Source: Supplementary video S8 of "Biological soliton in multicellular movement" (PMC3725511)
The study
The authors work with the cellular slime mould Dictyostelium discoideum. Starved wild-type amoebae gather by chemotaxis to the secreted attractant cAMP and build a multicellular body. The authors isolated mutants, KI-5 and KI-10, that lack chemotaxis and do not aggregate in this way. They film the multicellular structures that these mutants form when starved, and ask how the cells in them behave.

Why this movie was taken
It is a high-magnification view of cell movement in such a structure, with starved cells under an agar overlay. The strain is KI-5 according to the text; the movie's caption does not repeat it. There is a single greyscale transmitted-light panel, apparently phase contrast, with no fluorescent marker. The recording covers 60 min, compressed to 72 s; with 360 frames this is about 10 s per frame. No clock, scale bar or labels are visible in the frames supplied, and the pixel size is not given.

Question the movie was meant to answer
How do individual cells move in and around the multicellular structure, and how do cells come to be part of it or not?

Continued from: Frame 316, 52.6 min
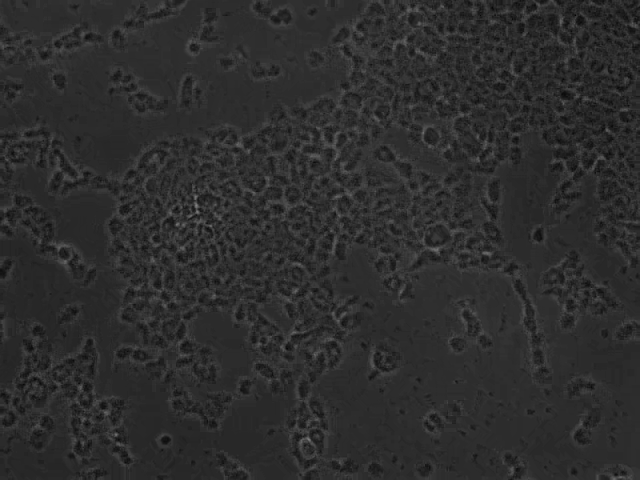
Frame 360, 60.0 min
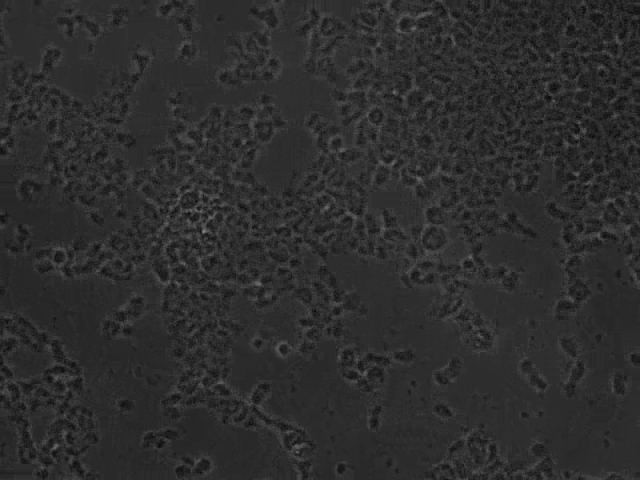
The fusion does not last: the two groups part and rejoin, so contacts here are being made and broken within minutes. The bridge opens from about 55 min, is cut down to narrow links by 56 to 57.5 min, then refills as a loose, holey network by about 59 min. I treated the separation as passing at 52.6 min, but the union was equally temporary.

The island meanwhile loses its compact outline and spreads into ragged arms, some meeting loose clusters on the side away from the packed group. A small patch of tight, bright-edged cells remains almost in place, perhaps thicker or piled up. Weak adhesion with poorly aligned crawling probably gives this fluid network, in contrast to the earlier band's shared direction.

The round bright-rimmed cell stands alone around 57.5 to 59 min, then is touched by an island arm without moving. The large ring-like cell also stays, and two small round bodies below the island hold position as neighbours come and go. Participation thus seems to require motility and responsiveness as well as contact, though no tracked cell shows the switch.

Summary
Starved KI-5 amoebae, which lack chemotaxis, still migrate as a group. From the first frames to about 15 min, a densely packed band advances into a loose sheet. Its cells crawl in nearly one direction at about two packed-cell widths per minute, while the sheet cells ahead share no such heading. The band's front moves faster, about three widths per minute, so sheet cells are being added as it arrives.

From about 14 min a graded rear follows, at least as fast as the front and again faster than the cells, so cells are shed there. The band is thus a moving pattern through which cells pass. Shed cells first keep the heading, and turn together by some 50 degrees or more, before direction is lost, earliest at the far rear and by about 37 min everywhere in view. The amoebae then form chains and two cohesive groups that touch, fuse and part until 60 min without net travel.

Contact following, in which a cell trails the rear of its neighbour, is the mechanism shown in other work on this mutant; without the adhesion protein TgrB1 no bands form (PMC7213982). No molecule is reported here.

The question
The movie answers much of it. Inside the structure cells move together (0 to about 24 min in the core). Cells appear to join by contact: wandering sheet cells take up the common heading and tight packing within a few cell widths of the front (0 to 15 min). They leave by loosening: the rear overtakes them (14 to 30 min), they broaden and follow for several minutes, then lose direction. The exchange is inferred from edges outrunning cells; no single cell was followed from sheet to band to sheet. Marked cells do make that passage in other work (PMC7213982). Some cells stay still while touched or surrounded, so contact alone does not recruit.

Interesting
First, packing and direction are lost separately. The front switches on both within a few cell widths, but at the rear cells loosen some ten minutes before their headings scatter. I am confident of the order, less of the cause; perhaps each cell's polarity persists until collisions erase it. Sparse labelling with actin and myosin II reporters, tracked through the rear, would test it.

Second, one small spot never flows. Cells there stay fixed while the band streams by (seen clearly from about 8 min), and the late island gathers around it (30 to 60 min). I am sure it is fixed to the substrate, not whether immotile cells or an uneven substrate cause it. Imaging in depth, viability dyes and repeating the experiment on fresh agar would separate these. The same dyes would show whether the round and ring-like cells that ignore every contact are alive.

Third, the late groups are cohesive but have no shared heading, so cohesion alone does not make a band. I am fairly sure. The shared direction may need a higher density or a supply of cells ahead; in the study's film of a band meeting cleared ground, its ridge fades there while part of it persists at one side. Varying cell density, and blocking adhesion or myosin II while tracking labelled cells, would test this.

